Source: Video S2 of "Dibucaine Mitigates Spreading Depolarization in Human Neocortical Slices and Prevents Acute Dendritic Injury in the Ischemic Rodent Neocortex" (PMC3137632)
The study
The authors use live human neocortical slices, cut from tissue removed during brain surgery on children, and a mouse stroke model to test candidate drugs, including dibucaine (a local anaesthetic and sodium channel blocker), against the effects of simulated ischaemia.

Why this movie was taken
It is the 1 µM dibucaine condition in a set of three slices from one patient (a 7-year-old girl; occipital cortex removed to reach a benign tumour); the others are an untreated control and 10 µM dibucaine. The 400 µm slice was pretreated for 1 h with 1 µM dibucaine, then superfused at 34°C with 100 µM ouabain (a Na+/K+-ATPase blocker, used as chemical ischaemia) plus 1 µM dibucaine. There is no fluorescent marker: near-infrared light is passed through the slice, and the change in light transmittance from a control image is shown in pseudocolour (blue to yellow for increases, read as cell swelling). Dendritic beading scatters light and lowers transmittance. Single panel, opening with a title card; each image averages 128 camera frames taken at 30 Hz. Clock in minutes, with 0 the start of ouabain; last frame 14.32 min. Scale bar 1 mm.

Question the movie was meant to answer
Does light transmittance change in a dibucaine-pretreated slice during ouabain exposure, and if so when, where and how strongly?

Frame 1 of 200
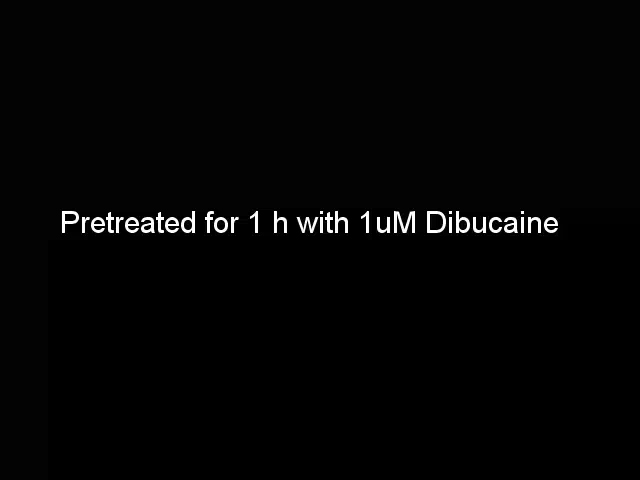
The system is a living slice of a child's occipital cortex, in which neurons, their dendrites and axons, and astrocytes share a narrow extracellular space. The Na+/K+-ATPase normally spends much of the tissue's ATP exporting sodium and taking up potassium, which holds membrane potentials negative and offsets the steady leak of ions and water into cells. Ouabain will stop that pump directly, mimicking the energy failure of ischaemia. In rodent cortex, such failure lets potassium build up outside cells until neurons abruptly depolarize together, and the event then spreads through the grey matter at millimetres per minute. Sodium, chloride and water enter, so cells swell and the slice transmits more light; later, dendrites can bead, scattering light and lowering transmittance.

Dibucaine blocks voltage-gated sodium channels and might slow sodium entry enough to delay or prevent that depolarization, though 1 µM may leave many channels working and other cation routes open. The readout is optical, so it reports depolarization only indirectly.

At this point no tissue is visible: the title card says only that the slice had 1 h in 1 µM dibucaine. Its cells presumably still have working pumps and near-normal volume, but this frame cannot show that.

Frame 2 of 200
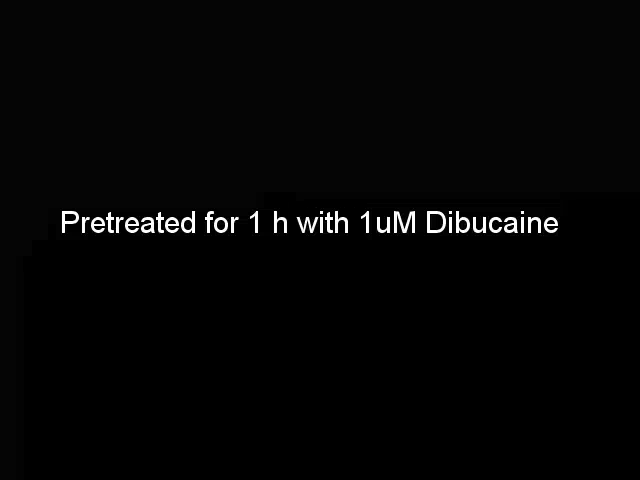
The cortical slice is still out of view behind the title card, so this interval carries no evidence about its cells, and the ouabain clock has not appeared. Nothing can yet be said about cell volume, depolarization or dendritic structure, and the unchanged card should not be read as a quiet tissue baseline. What the card does establish is the drug history: the hour in dibucaine came before the pump was blocked. Dibucaine is lipophilic, so that hour probably lets it diffuse into the 400 µm slice and cross membranes to reach its binding site on the inner side of the sodium channel pore, meaning that any protection should be in place when ouabain arrives.

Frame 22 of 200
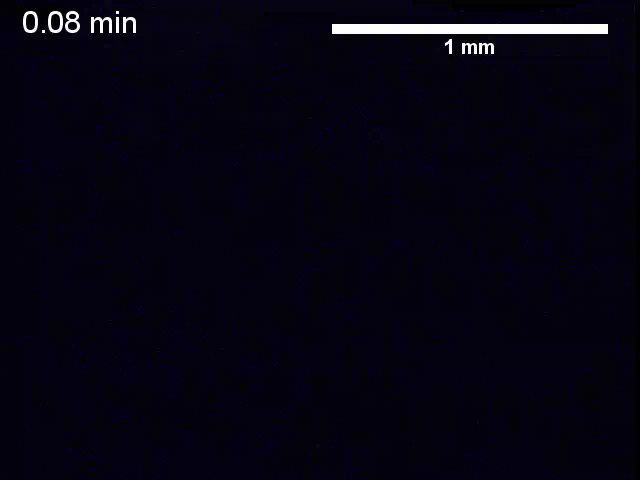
The slice's cells are still holding their volume five seconds into the ouabain exposure: at 0.08 min, transmittance across the roughly 2.3 mm of cortex in view barely differs from the control image, with only a faint, patchless grain that is probably noise. This is the first true baseline, and it means no part of the tissue started out visibly swollen relative to the control image.

That quiet is expected with or without dibucaine. Ouabain must first arrive in the superfusate and diffuse into 400 µm of tissue, and even fully blocked pumps would let ion gradients run down only gradually, as sodium leaks in and potassium accumulates outside. So protection cannot be judged yet. Because this is a difference image, cortical layers and white matter are invisible, and any hour-long effect of dibucaine itself on cell volume would probably be subtracted out, if the control image was taken after pretreatment.

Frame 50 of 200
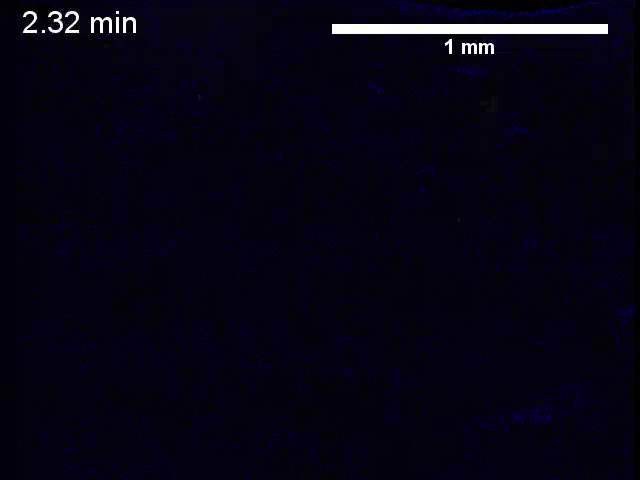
At 2.32 min the slice is still in the slow run-down phase. Almost all of its cells remain near control volume, and no swelling front has crossed the grey matter. Ouabain is probably reaching pumps from the slice surfaces inward, so sodium should be creeping into cells and potassium collecting outside, without yet reaching the threshold for collective depolarization.

The one departure is very faint: a patch about 0.4 mm long emerged by roughly 0.5–0.8 min and has strengthened gradually in place, with similar traces at the field's margins. Because it persists, it is unlikely to be flicker. It could be slight early swelling, perhaps of astrocytes taking up potassium, but small tissue movement would also give weak differences at edges. It has not spread as a depolarization wave would.

This quiet does not yet show protection by dibucaine, since an untreated slice might also be silent this early.

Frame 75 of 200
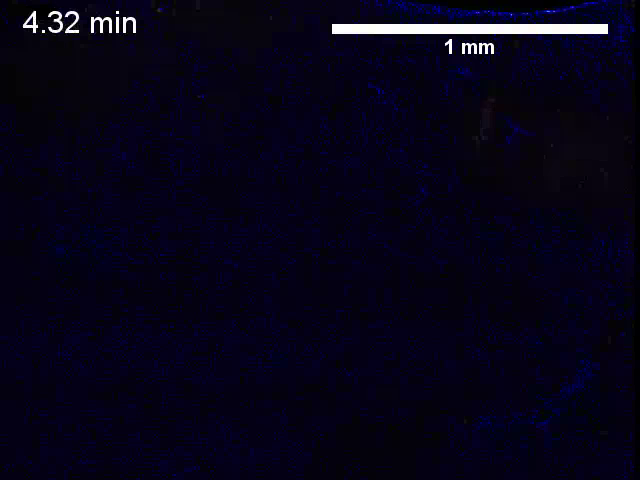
At 4.32 min into ouabain, the cortical cells have still not swollen together: no front has crossed the grey matter, so the slice probably remains short of collective depolarization. Pump block should meanwhile be letting sodium and potassium gradients drain. The faint, fine-grained rise across much of the field fits slight, diffuse swelling, perhaps including astrocytes taking up potassium, but is close to the noise.

The local patches do not behave like a depolarization wave. The earlier one became a clearer curved band, and another area, about 0.5 mm wide, shows a different, very weak signal. Both stay nearly in place for more than 1.5 min. The second area seems to start abruptly at 2.48 min, but the whole compressed image is refreshed at that moment, so the suddenness says nothing about the tissue. Its persistence while its surroundings drift upward is more informative: cells there may be swelling less, dendrites may be starting to bead, or the tissue may have shifted slightly. Dibucaine could be prolonging this quiet, but only the untreated slice can show that.

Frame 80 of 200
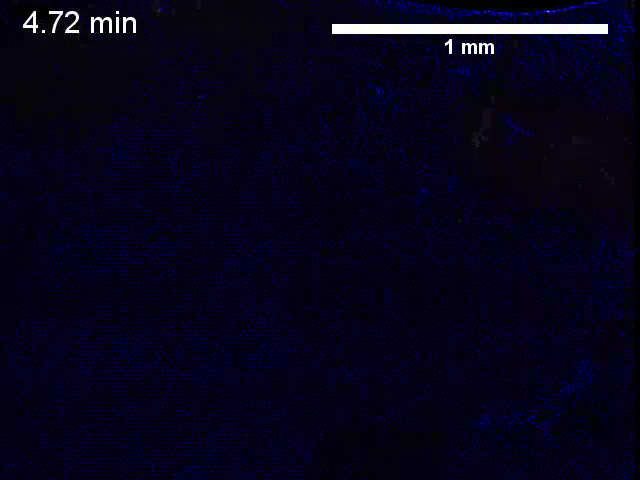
The cortical cells may be starting to swell slightly and diffusely, still with no collective depolarization front. Between 4.32 and 4.72 min, transmittance rises by a small and similar amount across most of the slice, including the far side, the strip under the curved edge and the tissue at the adjacent field margin. The rise builds over successive images rather than flickering, which supports the earlier suggestion of slight diffuse swelling, although it remains near the detection limit and a slow drift in illumination could contribute. Illumination alone fits less well, because a few areas, among them the differently signed patch, hardly take part.

With pumps blocked, astrocytes probably take up potassium and chloride with water while neurons slowly gain sodium. A change this weak and without a clear edge fits such gradual loading better than the abrupt opening of large cation conductances. The curved band and the differently signed patch stay in place, so neither looks like an advancing wave. Whether any region is nearing the depolarization threshold cannot yet be told.

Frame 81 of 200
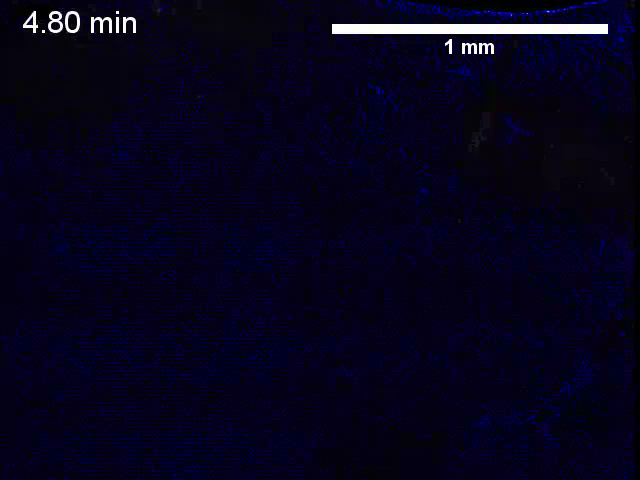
The cortical cells show no resolvable volume change over these five seconds: between 4.72 and 4.80 min, the weak diffuse transmittance rise persists at much the same strength, and its small differences are no larger than the flicker between neighbouring images. The faint signals near the tissue edge and the fixed patches also stay in place.

The interval is short but informative. A depolarization wave moving at the few millimetres per minute known from rodent cortex would advance roughly 0.15–0.25 mm in this time, and neurons at its front would swell sharply; nothing of that kind appears. The slice is therefore probably still running down its sodium and potassium gradients, with any swelling slow enough for the cells' remaining potassium and chloride handling to limit it. Five seconds is too brief to confirm or reject the slow rise noted earlier, or to credit dibucaine for the delay.

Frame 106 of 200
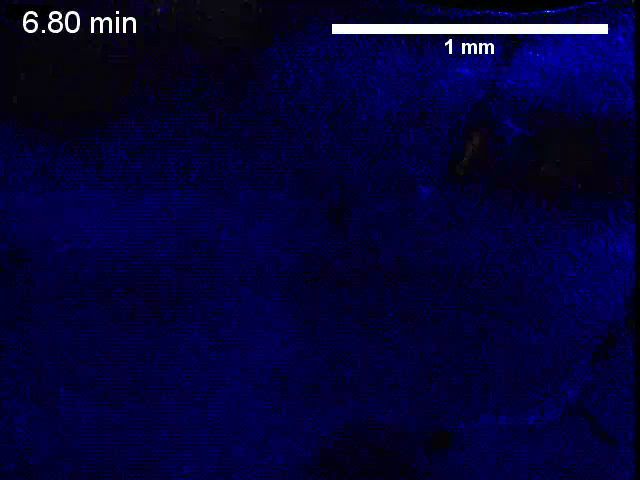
The cortical cells are now swelling measurably across most of the slice, and the swelling is accelerating. From 4.80 to about 5.8 min transmittance creeps up, then it climbs faster to 6.80 min. This supports the slow rise suspected earlier. Its uneven pattern makes simple illumination drift a poor explanation.

One zone nearly 0.5 mm wide, just inside the curved tissue edge, pulls ahead from about 6.2 min, with weaker rises at the adjacent field margin and broadly on the far side of the slice. Cells there have probably accumulated more sodium and chloride, with water following, and the near-edge zone may be a focus approaching or entering collective depolarization. It has brightened largely in place, however, without a clear travelling front, so graded swelling remains possible.

The differently signed patch and two other areas barely join in. Persisting while their surroundings swell, they may be white matter, damaged tissue or early beading, so tissue shift alone now looks less sufficient. Dibucaine at 1 µM has not prevented swelling.

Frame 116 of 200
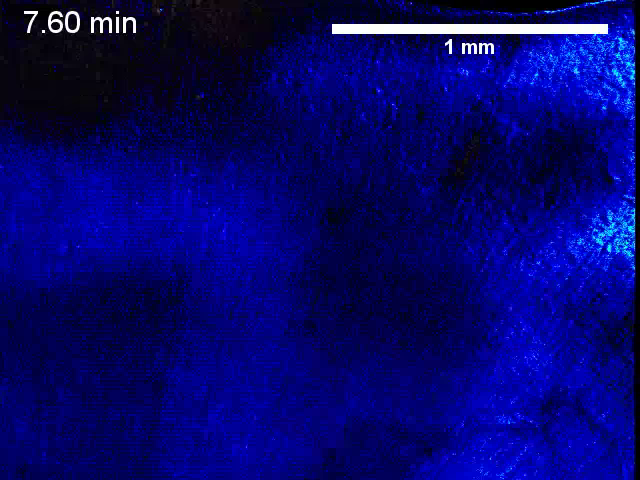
The slice has probably entered spreading depolarization. Near the field margin, on the deeper side of the earlier near-edge zone, cells that had been swelling slowly jump in transmittance between 7.20 and 7.36 min. The leading edge of the raised area then advances inward, about 0.3–0.6 mm between 7.20 and 7.60 min, merging with another rise at the same margin. That is roughly 1 mm/min, close to the 1.7 mm/min measured along layer 4 in rat slices deprived of oxygen and glucose (PMC5736969). A sudden local jump with an advancing edge fits neurons depolarizing together as large cation conductances open, with released potassium, and probably glutamate, recruiting adjacent cells. The source may lie outside the field.

The near-edge zone and a broad band on the far side brighten more gradually, so they may be separate foci or strong graded swelling. Behind the new front, some tissue has already dimmed, from either partial volume recovery or early beading.

The small non-joining patch beside the near-edge zone now brightens clearly, so fixed damage there looks less likely. If this is depolarization, 1 µM dibucaine did not block it here; any delay needs the control.

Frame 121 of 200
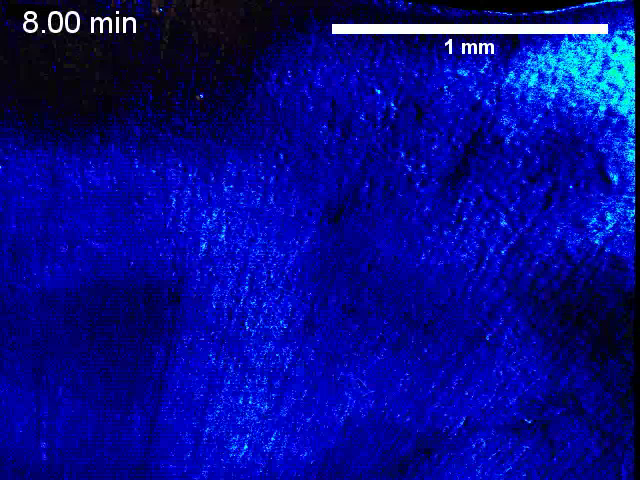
Spreading depolarization now looks more likely, and it probably has more than one site of origin. From the deeper margin focus, the band of swollen cells moves about 0.2–0.3 mm farther into the slice by 8.00 min, while a dimmed area widens behind it. That moving rise and fall fits cells swelling as cations and chloride enter with water, followed by a second process. With ouabain still present, early dendritic beading is a better guess for the dimming than full volume recovery, though transmittance has only fallen back toward control.

On the far side, a band about 0.4–0.5 mm wide, already rising at 7.60 min, climbs steeply while the tissue between it and the marginal front is still darker, so it was probably recruited separately. Its outer border stays in place over this interval and may follow a layer or local vulnerability. In rat cortex under ischaemia-like conditions, depolarization often starts at two or more sites, whose fronts then collide (PMC5736969).

The near-edge zone rises most strongly, still largely in place, and the superficial tissue beside it, the gap between the regions and the patch that had not joined in are all filling. Paired light and dark grain suggests that swelling tissue is also shifting slightly.

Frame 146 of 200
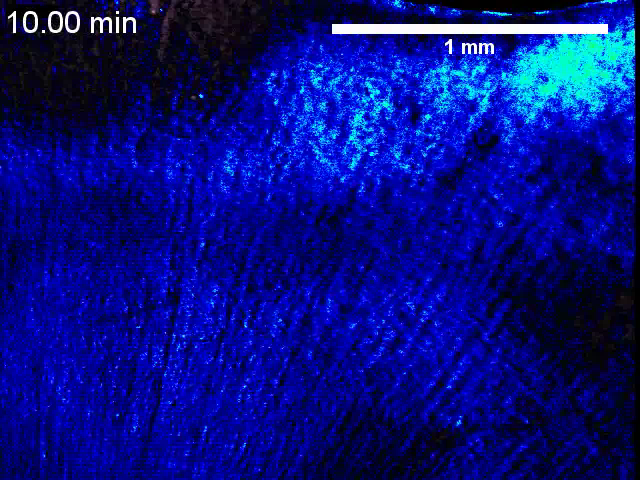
The wave of swelling has now passed through most of the deeper tissue, leaving the strip under the curved edge as the most swollen region. A zone roughly 0.8 mm long and 0.5 mm deep beside the near-edge focus, already past half of its rise at 8.00 min, climbs until about 9.0 min and then nearly plateaus through 10.00 min. It rises almost together rather than behind a clean front, and its inner border is fairly sharp. If the edge is the pia, these may be superficial layers, where dense dendrites and astrocytes could hold more water.

The near-edge focus behaves differently: it peaks at about 8.8 min, the strongest increase so far, and then declines, its brightest area shrinking by about a quarter by 10.00 min. The far-side band peaks just after 8.0 min and fades while the darker tissue beyond it fills in, so its border dissolves. Behind the marginal front, dimming persists and a few differently signed specks appear from about 9.4 min, modestly favouring beading over volume recovery, since blocked pumps prevent ion gradients from being restored. Growing paired light and dark streaks indicate slight tissue shift, which keeps this uncertain.

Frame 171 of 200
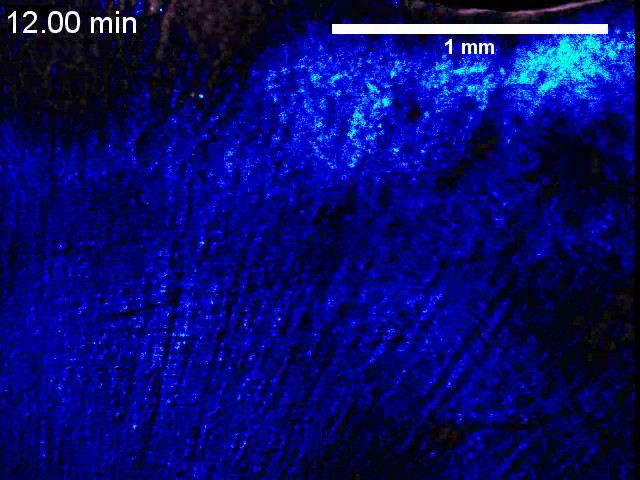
The slice is now in a slow aftermath. No new front appears, and transmittance falls far more slowly than it rose. The near-edge focus, the most swollen tissue, loses most: its brightest area halves over these two minutes and draws back about 0.1 mm from its deeper side. The neighbouring superficial zone fades less, and the tissue closest to the edge hardly fades. Much of the small fall elsewhere comes in shared steps between about 11.3 and 11.7 min, which suggests a change in illumination rather than shrinking cells.

Just beneath the focus, low-signal tissue widens and joins into patches, with a few faint specks below control level from about 11.4 min. Since blocked pumps cannot restore ion gradients, the likelier cause is dendrites beginning to bead, their scattering cancelling the signal of cells that are still swollen. In rat cortical slices, too, a rise in transmittance was followed by a fall attributed to beading (PMC5736969). The near-control transmittance of these patches therefore need not mean recovery. Beading itself is not resolved, and net signal below control remains sparse.

The tissue edge flips from positive to negative signal, so the slice is shifting or deforming slightly, which could explain some local dimming.

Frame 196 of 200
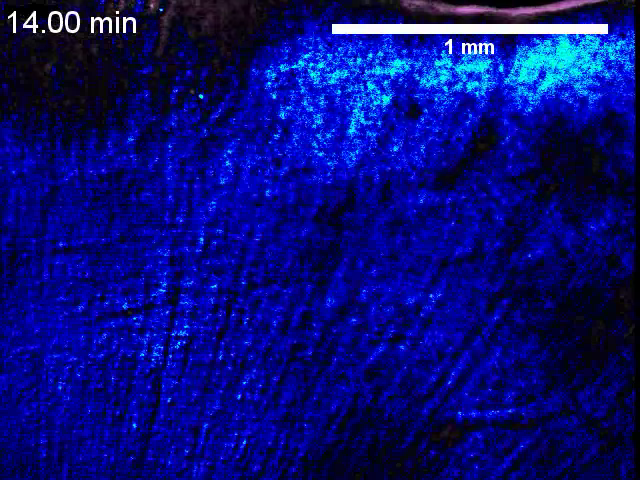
The depolarized tissue has settled, with no sign of a second wave. Through most of the slice, the small change since 12.00 min comes as brief dips and rises shared by all regions, including tissue that barely responded, with a last shared step up at about 13.0 min. Illumination explains that better than cells swelling together. Most of the superficial strip and the near-edge focus are therefore simply holding their raised transmittance: with pumps still blocked, depolarized cells cannot export sodium, so chloride and water stay with it.

One sliver, within about 0.25 mm of the tissue edge beside the focus, rises more than its surroundings. Cells there may still be taking up water, but the edge signal also grows more negative, so tissue creeping toward the edge could contribute.

The patches just beneath the focus stay near control transmittance, while much of the deeper tissue keeps a weaker rise. The low-signal patches neither fill in nor clearly spread, and sparse below-control specks do not clearly multiply, so beading there has not visibly progressed. Beading balanced against swelling remains possible, but so does weaker lasting swelling. Nothing here indicates recovery.

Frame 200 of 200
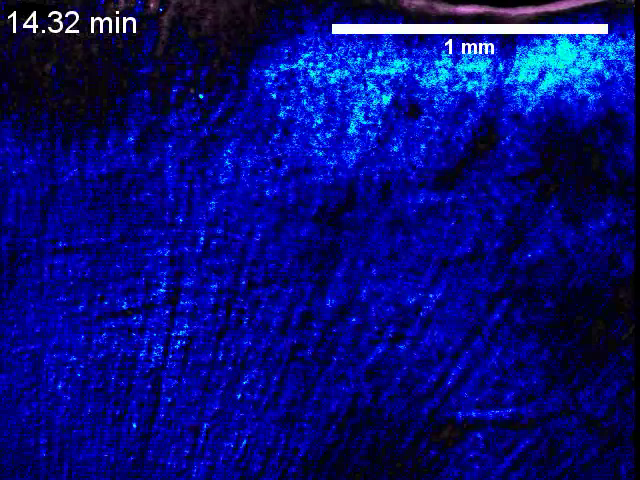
The slice ends in a near-steady swollen state. Over these last 19 seconds no new front appears, and the superficial strip keeps its raised transmittance, with any change no larger than the flicker between images. Much of the deeper tissue also keeps a weaker but clear rise; only patches of it, chiefly beneath the near-edge focus and at the field margin, lie near control, and their sparse below-control specks hold their places. With pumps still blocked, the swollen cells probably cannot shed their sodium, chloride and water, so swelling persists. In the low-signal patches, weaker swelling and beading offset by swelling remain indistinguishable.

Over the whole exposure, a slice pretreated with 1 µM dibucaine still responded: slow diffuse swelling, then from about 7.2 min an abrupt, spreading rise that probably marks depolarization, then uneven fading with lasting superficial swelling. Sodium entry through routes other than dibucaine-blocked channels, or incomplete block, could explain this. Whether dibucaine delayed or weakened the response requires the untreated slice.

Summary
Na+/K+-ATPase normally offsets the constant leak of sodium into cortical cells. Ouabain stops it, so sodium gradients run down, potassium collects outside and water follows salt inward. Transmittance reports the resulting swelling, not voltage.

This dibucaine-pretreated slice stayed near control at 2.32 min, then swelled slowly and diffusely, faster from about 5.8 min. Between 7.20 and 7.36 min, tissue at one margin rose abruptly. The rise spread inward at roughly 1 mm/min while another band brightened separately, which probably marks multifocal spreading depolarization. A zone under the curved edge was past half of its rise by 8.0 min and swelled strongly, almost together, until about 9.0 min.

Tissue behind the marginal front dimmed. The near-edge focus peaked at about 8.8 min and lost much of its signal by 12 min. After that most regions held steady apart from small steps shared by the whole field. At 14.32 min the superficial strip was still strongly raised, and much of the deeper tissue kept a weaker rise, with only patches near control. Tissue shift complicates local changes.

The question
Yes. Transmittance changed despite 1 µM dibucaine. Little changed by 2.32 min (frame 50); a graded rise was clear at 6.80 min (frame 106), and an abrupt, spreading rise began at 7.20–7.36 min (by frame 116). The strongest increase lay just under the curved edge, peaked at about 8.8 min and was still present, though lower, at 14.32 min (frame 200). Elsewhere it was weaker and patchy, and net decreases were sparse. No region reached the top of the display scale, and no calibration is shown, so strength is only relative.

The companion movies give the comparison. The untreated slice from the same patient rose abruptly at about 5 min, several times more steeply, and about a fifth of its field reached the upper part of the scale. The 10 µM slice rose fastest at about 9.3 min. Here the rise was thus about 2 min later and weaker than untreated, as expected if dibucaine delays depolarization. With one slice per condition and different cortical fields, the drug's effect is suggested, not proven. Strength does not simply follow dose: the 10 µM slice had a larger bright area than this one.

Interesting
First, the superficial strip swells most and has a fairly sharp inner border. The untreated slice instead first rose in an arc well below the pia, before the swelling spread toward the surface; in rat barrel cortex layer 4 goes first (PMC5736969). Superficial layers here may have more swelling-prone dendrites or astrocytes, or ouabain may enter there faster. The pattern is clear; its cause and laminar identity are uncertain. Staining the slice for layers afterwards, and imaging labelled astrocytes and dendrites, would test this.

Second, separate regions rise before the tissue between them fills in. Several sites may reach depolarization threshold independently, or one wave may arrive from outside the field or from another depth. The 10 µM slice also rose at separate sites. I am moderately confident in separate recruitment. Wider imaging with potassium or voltage electrodes at several sites would decide.

Third, a large area beside the superficial strip barely rises, and only a small part of it nearest the edge becomes slightly negative, plainly by 10.00 min. It could be surgically damaged tissue, white matter, beaded dendrites or simply displaced tissue. I am confident it responds differently, but not why. Viability and myelin staining, two-photon imaging of dendrites and motion-corrected transmittance would separate these.

